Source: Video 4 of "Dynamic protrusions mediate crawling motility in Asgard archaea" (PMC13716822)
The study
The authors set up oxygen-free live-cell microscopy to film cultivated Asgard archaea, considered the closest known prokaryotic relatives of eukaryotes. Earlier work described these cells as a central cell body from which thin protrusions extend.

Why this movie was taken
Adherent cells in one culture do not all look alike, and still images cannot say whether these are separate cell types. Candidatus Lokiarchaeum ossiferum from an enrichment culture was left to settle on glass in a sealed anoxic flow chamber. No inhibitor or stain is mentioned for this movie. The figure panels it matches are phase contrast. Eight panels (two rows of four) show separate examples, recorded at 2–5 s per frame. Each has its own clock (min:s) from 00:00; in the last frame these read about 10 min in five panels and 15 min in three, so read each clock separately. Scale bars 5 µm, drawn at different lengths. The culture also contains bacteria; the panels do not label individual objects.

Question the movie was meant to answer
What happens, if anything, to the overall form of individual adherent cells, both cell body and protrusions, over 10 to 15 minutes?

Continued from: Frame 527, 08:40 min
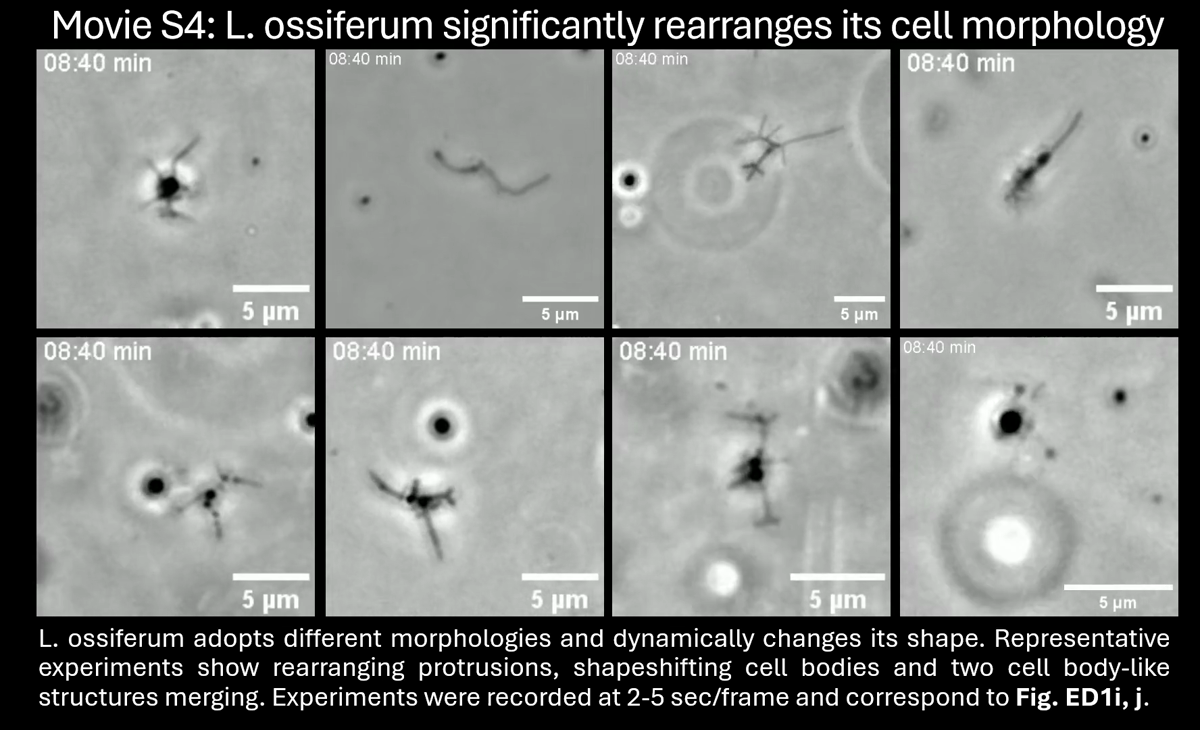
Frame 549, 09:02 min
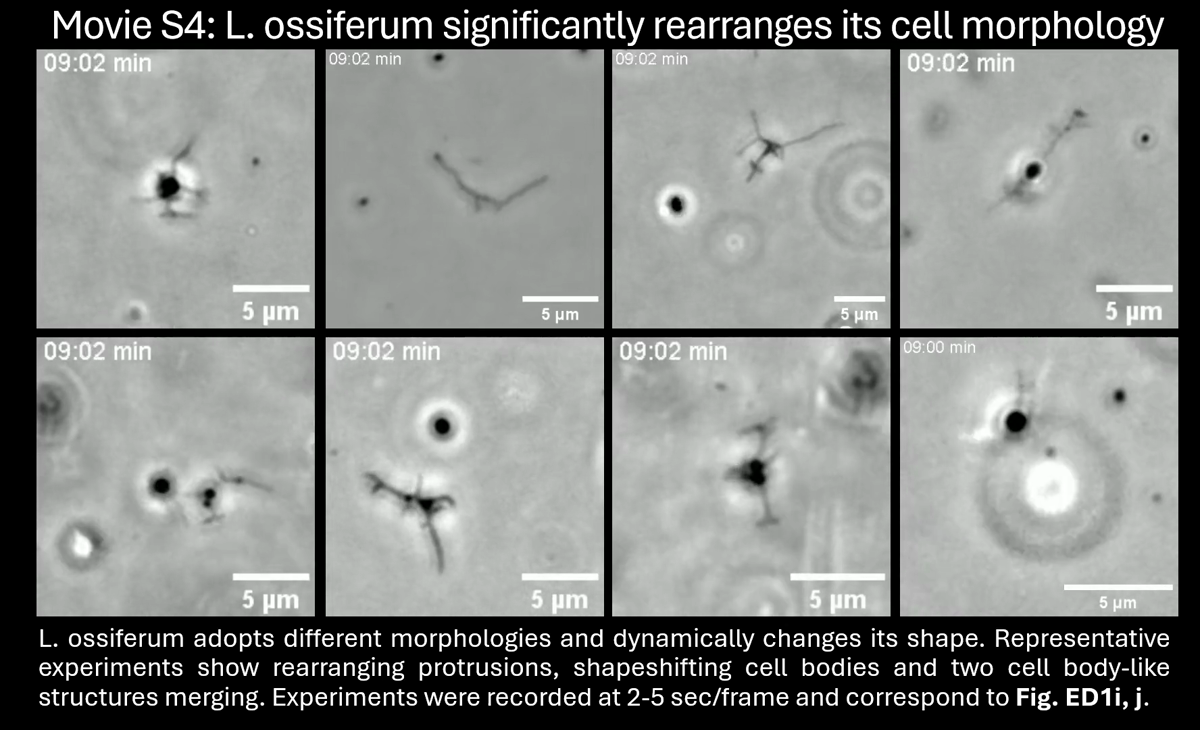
The paired swellings now give way to one rounded dense body between two thin, oppositely directed arms. The cell is still a spindle at 08:54, thins at its ends by 08:58 and has a compact body by 09:02, while its long arm becomes beaded toward the tip. Cytoplasm probably drained from the axis into the centre, making the classic body-and-arms form a state this cell can enter within seconds. A spindle tipping upright would also look round from above, earlier gatherings reversed, and phase contrast cannot show whether membranes fused.

In the last panel, bright, blurred arms still surround the body at 08:55, and by 09:00 one points up and another sideways, so this cell keeps protrusions outside the focal plane.

In the top row's third panel, a cell that had been little more than thin branches darkens at its upper junction, probably starting to gather a body. The knotted cell's two lobes crowd together again, the large forked arm's lower branch shortens to a small fork, and the cell below the isolated round object lengthens its lower arm by about 1 µm.

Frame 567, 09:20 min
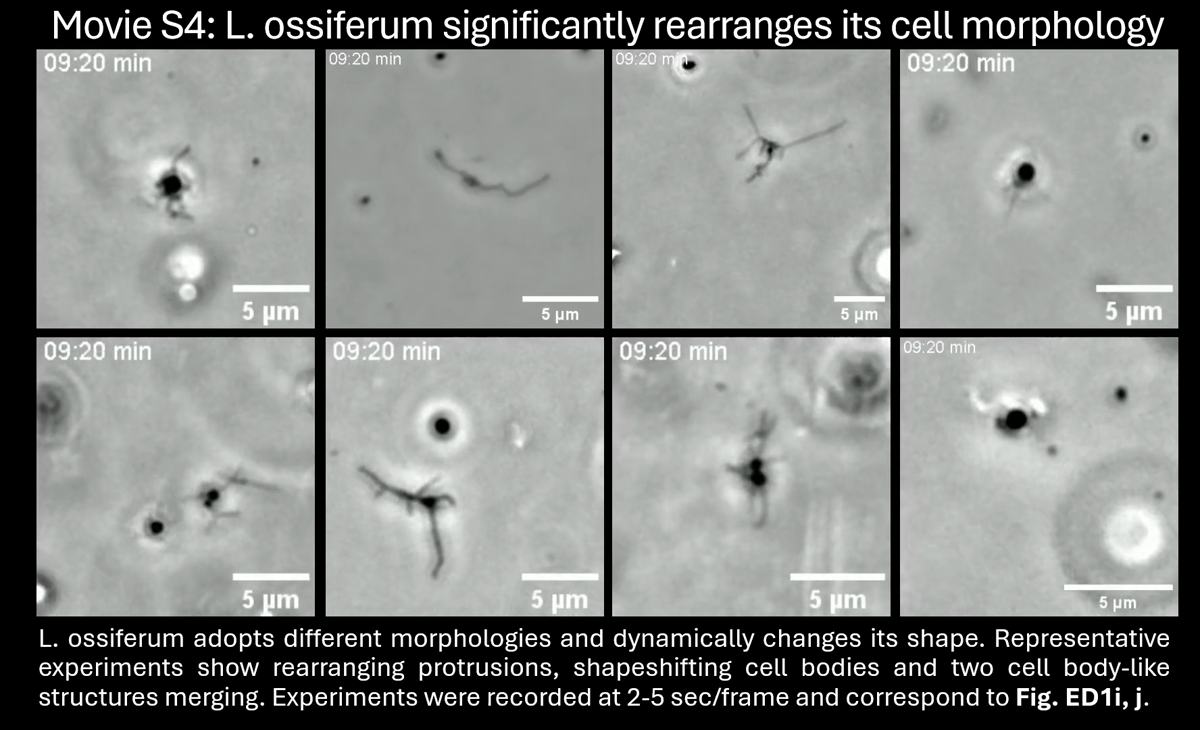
Some protrusions are now clearly tilting through the focal plane, not only growing and shrinking. In the last panel, the bright blurred arms give way to a sharp, beaded arm over 3 µm long by 09:05. It is gone by 09:10, and bright curled arms flank the body at 09:20. The body barely moves, so it probably stays anchored while its arms bend or sway.

The paired swellings keep their single rounded body. The long arm fades by 09:10, at once reappears as a short bright curl and is absent by 09:20; turning bright as it fades suggests it has lifted off the glass and may still be there out of focus.

In the top row's third panel, the branched cell gathers a dense body at its upper junction by about 09:14, so a cell without a distinct body can make one in place.

The round body beside the large forked arm, which carries its own fine spikes, shifts almost 3 µm, mostly after 09:14, while that arm's dense node stays put. The two are therefore not rigidly joined, though a fine, unseen tether remains possible. The knotted cell's two lobes separate visibly again.

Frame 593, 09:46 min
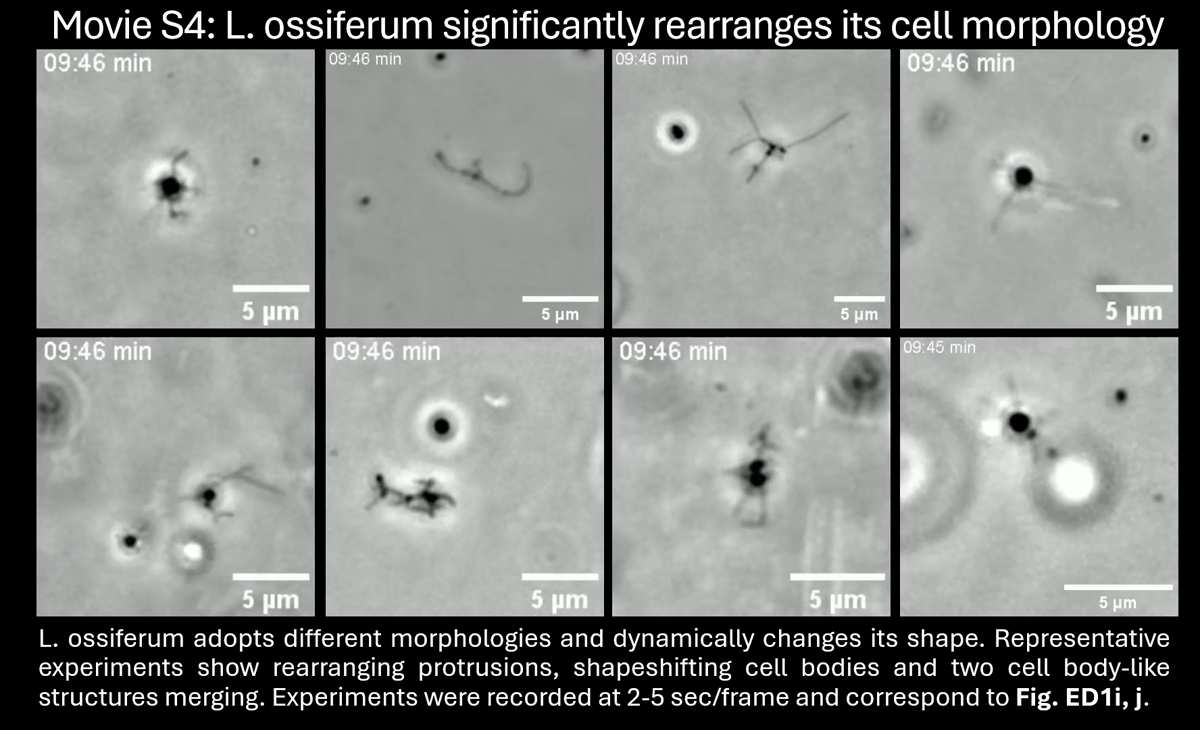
The cells show that a vanished arm need not be a retracted one. The former paired swellings regain a long arm, bright and blurred by 09:24, sharp at 09:38, then swung to a new angle by 09:42 and partly bright again at about 6 µm by 09:46. Such rapid swings through focus fit a flexible arm, tethered at the body, that had tilted away. Two shorter arms on the other side of the body stay in focus much of this time, so probably only some arms are lifted.

By contrast, the cell below the isolated round object really rearranges: its nearly 5 µm lower arm shortens by 09:24, folds among side branches by 09:30, and ends as a compact, knobby cluster. Filament disassembly and membrane folding could both contribute.

The round body beside the large forked arm leaves focus and drifts under that cell's node while a similar object wanders in, so it was probably a separate cell that came loose. The new body in the top row's third panel resolves into several dense beads. The slender cell curls one arm into a hook. A bright object passes the last cell, hiding its arms, while its body stays round and in place.

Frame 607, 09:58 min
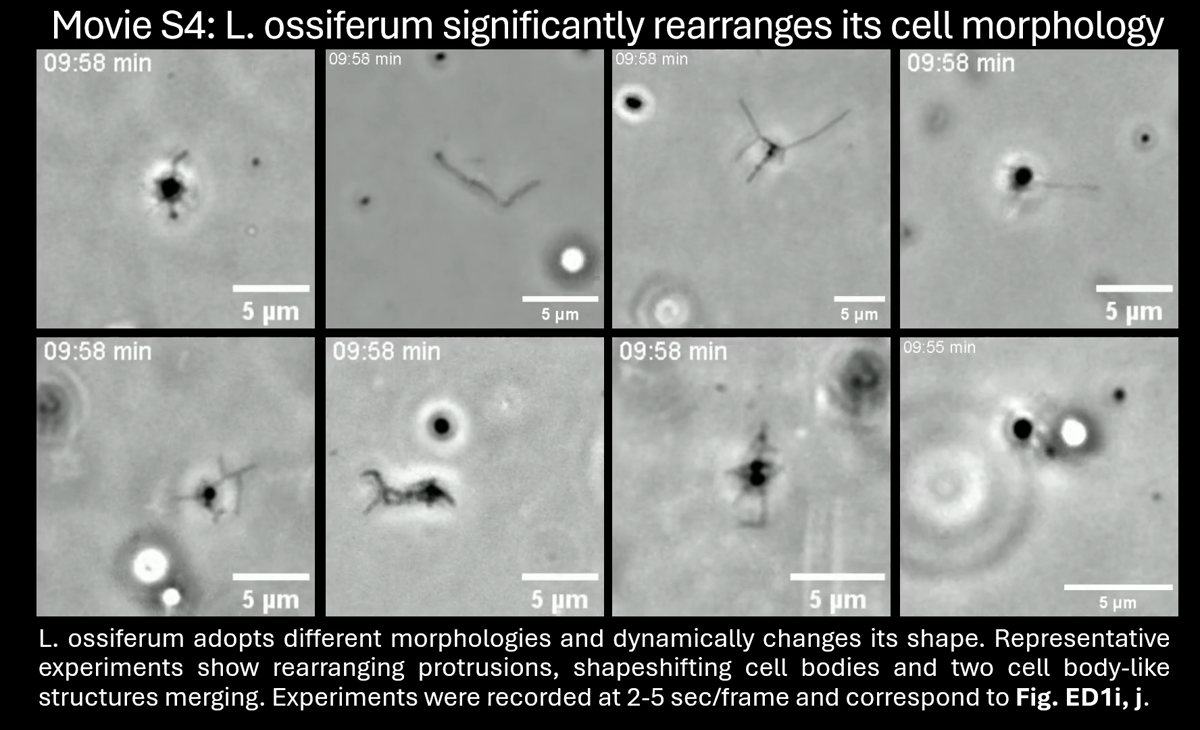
The cells now show that many fast outline changes are bending and tilting of flexible arms. The slender cell's hook opens by 09:48, curls again at 09:54, then straightens into a sharp kink at 09:58, with its side spur no longer visible. Reversal within seconds fits thermal or flow-driven flexing, though filament forces could contribute. Likewise, the former paired swellings' long arm returns to focus as a thin, dark line by 09:54, while a shorter arm turns from dark to bright and blurred. Their single body persists.

Branch layout changes too. The large forked arm shortens, one branch now crosses it, and a roughly 2 µm arm points the opposite way. The knotted cell's lower box-shaped end becomes an inverted T while its body stays two-lobed, and the cell below the isolated round object reopens a fork from its knobby end. Folding and filament turnover could both contribute.

In the last panel, a short, beaded stub points toward the faint fixed spot beside the body at 09:45 and becomes a clump around that spot by 09:50, and a bright, blurred arm appears elsewhere on the body, so this cell still has protrusions.

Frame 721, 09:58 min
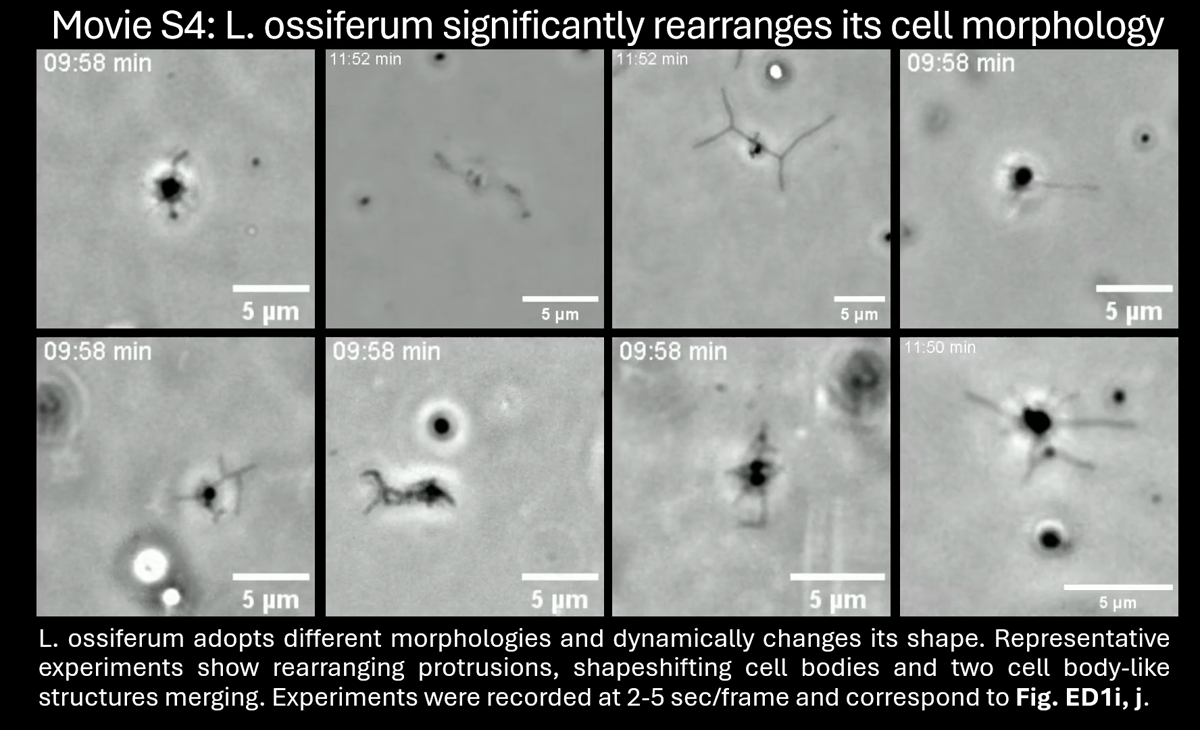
The last cell returns to a many-armed form, so its nearly bare state was reversible. After bright objects drift past, its right-hand arm lengthens from about 3.2 µm at 10:55 to 4.6 µm at 11:50, measured from the body centre, and its tip advances past the small dense object, which stays put. Steady advance favors growth, probably by lokiactin assembly with added membrane, although refocusing could explain why other arms appear. The round body turns angular, and lower arms diverge at the faint fixed spot that has lain beside it from the start, so they may grip or cross something on the glass there.

The slender cell gathers a dense body of its own, thick by 10:52 and compact by 11:33, while its right-hand arm becomes short and beaded. At 11:50 the lump pales and blurs, most likely because it lifts out of focus; fragmentation is not shown.

The cell in the top row's third panel ends with its body between two forked arms, spanning nearly 14 µm. The body lies roughly 1.4 µm from its earlier place, so mass may have moved along the arm network.

The other five recordings have ended, so their stillness says nothing about stability.

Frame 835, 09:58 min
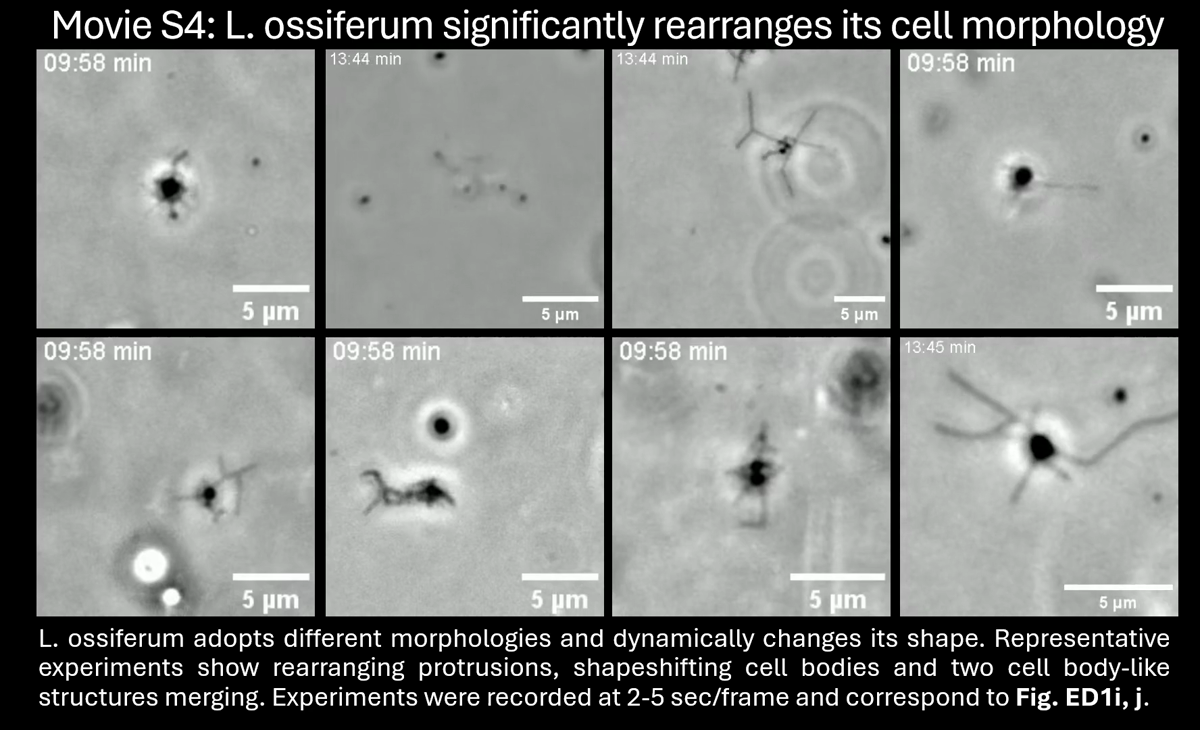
The last cell keeps building long arms while most short spikes disappear, perhaps through reuse of their material. Its right-hand arm lengthens from under 5 µm to over 6 µm by 12:45, then reaches the edge of the view. This gradual extension strengthens the case for growth, probably through filament assembly and membrane supply. The two left arms also lengthen. The body shifts about 1.3 µm by 13:40, away from the upper arms toward the short lower ones and over the faint fixed spot, while the small dense object stays put. The right arm is bent near the body by 13:45, as if the body had moved while the arm farther out held its place; pulling by lower arms or slackening of others could do this.

In the top row's third panel, the body shifts about 2.5 µm to the right-hand fork, turning two linked forks into a star. Mass flow along the connecting arm or its shortening could do this.

The slender cell stays in one piece. Its dense body swings over 3 to 4 µm and repeatedly turns from dark to bright as it bobs through focus, while its left tip keeps its place and two beads mark its thin right-hand arm. The body is probably lifted off the glass but tethered.

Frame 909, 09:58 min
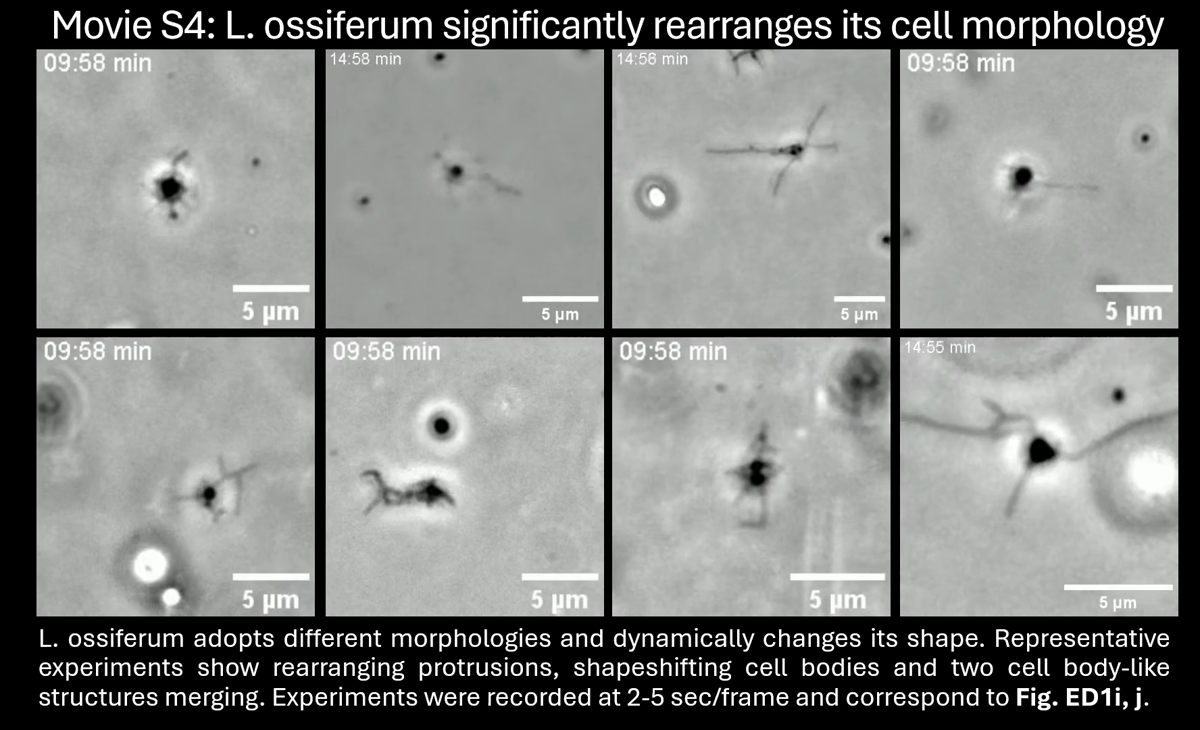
The slender cell's lifted body settles back onto the glass and the cell takes the classic body-and-arms form. The body is still bright and out of focus at 13:51, dark again at 13:56, and from about 14:05 stays sharp and nearly still, about 1 µm across. Its thin right-hand arm carries two beads until about 14:25, then becomes an even line of roughly 4 µm by 14:38, so beading was reversible and its material probably spread along the arm or drained into the body. Short bright arms beside the body show that some protrusions remain out of focus.

The last cell lengthens its left arm from about 5 µm past the edge of view while the neighbouring tine shrinks to a short forked stub. Their junction moves outward on a longer shared stem, as basal growth or zippering of the two arms might do. The lower arm shortens by 14:20, then extends by over 1 µm.

In the top row's third panel, the left fork becomes a single straight arm of about 8 µm. In these three cells, slender, beaded, forked and compact forms are thus interchangeable states over minutes, not fixed cell types.

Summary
*L. ossiferum* seems to work as a flexible, connected membrane system in which cytoplasm and protrusion material are redistributed while most cells stay roughly in place. By 01:10 the last cell had lengthened some arms while shrinking others, and one lower arm then grew steadily from about 1.4 to 3 µm by 02:25, which suggests local control, probably through lokiactin turnover; no filaments were visible. Bodies gathered and loosened. The first cell's two lobes closed into one mass by 01:10 that lasted to 09:58. A slender cell thickened at mid-axis near 02:50, thinned by 03:15, then gathered a knotted body (04:20–04:58) that later showed two lobes. The paired swellings moved apart (01:36–01:50), nearly touched (about 03:40), crowded together (05:34–06:10), separated by 06:24, and gave way to one rounded body by 09:02 that lasted to 09:58. In the top row, a branched cell gathered a body by about 09:14, and a slender one by 11:33, which then swung in and out of focus and settled by 14:05. The last cell looked nearly bare at 08:40, but its arms had largely tilted out of focus. It later extended one arm from about 3.2 to over 6 µm (10:55–12:45).

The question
The overall form of single adherent cells changes repeatedly, and often reversibly, within 10 to 15 minutes. All eight cells rearranged protrusions, and several made a compact body from lobes or slender branches, though some bodies, such as the last cell's, stayed compact throughout. Compare 00:50 and 01:10 for the first cell; 00:00, 06:24 and 09:58 for the paired swellings; 04:20 and 04:58 for the knotted cell; and the last cell at 08:40 and 14:55 for regained visible arms. The movie clearly shows that shape alone does not define fixed cell types here. It answers the mechanism only partly: bending and focus changes mimic growth or loss, an elongated body tipping upright would look round, and phase contrast cannot show whether the swellings were one cell or two, or whether membranes fused.

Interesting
1. Dense bodies gather, split and regather. The body may be a movable pool of cytoplasm rather than a permanent compartment. The shape change is clear; one shared cytoplasm is only moderately likely. In a companion movie with stained DNA, two touching bodies each carry DNA, while DNA in a stick-shaped cell changes form with the cell, so both readings remain open. DNA and membrane dyes, plus photobleaching one lobe, would test continuity during a merger.

2. Arms become rows of beads (last cell, 07:05–07:35; slender cell, about 11:30 to 14:25) and can become smooth again (14:38). This could be membrane pearling from lost filament support or raised tension, or cytoplasmic clumps moving along a tube. Constrictions crossed by filaments are known in this species (PMC9834061), so filaments need not be lost. I am moderately sure of beading and unsure of its cause. Osmotic shifts, actin inhibitors and cryo-electron tomography of beaded arms could separate these.

3. Bodies shift among their arms while nearby objects stay put (last cell, about 1.1 µm one way by 05:35, then 1.4 µm back by 06:10, and 1.3 µm by 13:40), and another shifts about 2.5 µm by 13:44. Attached arms may pull, but slackening or internal flow could contribute. My confidence is low to moderate. Interference reflection imaging of contacts, compliant substrates and cutting one arm with a laser would test traction.

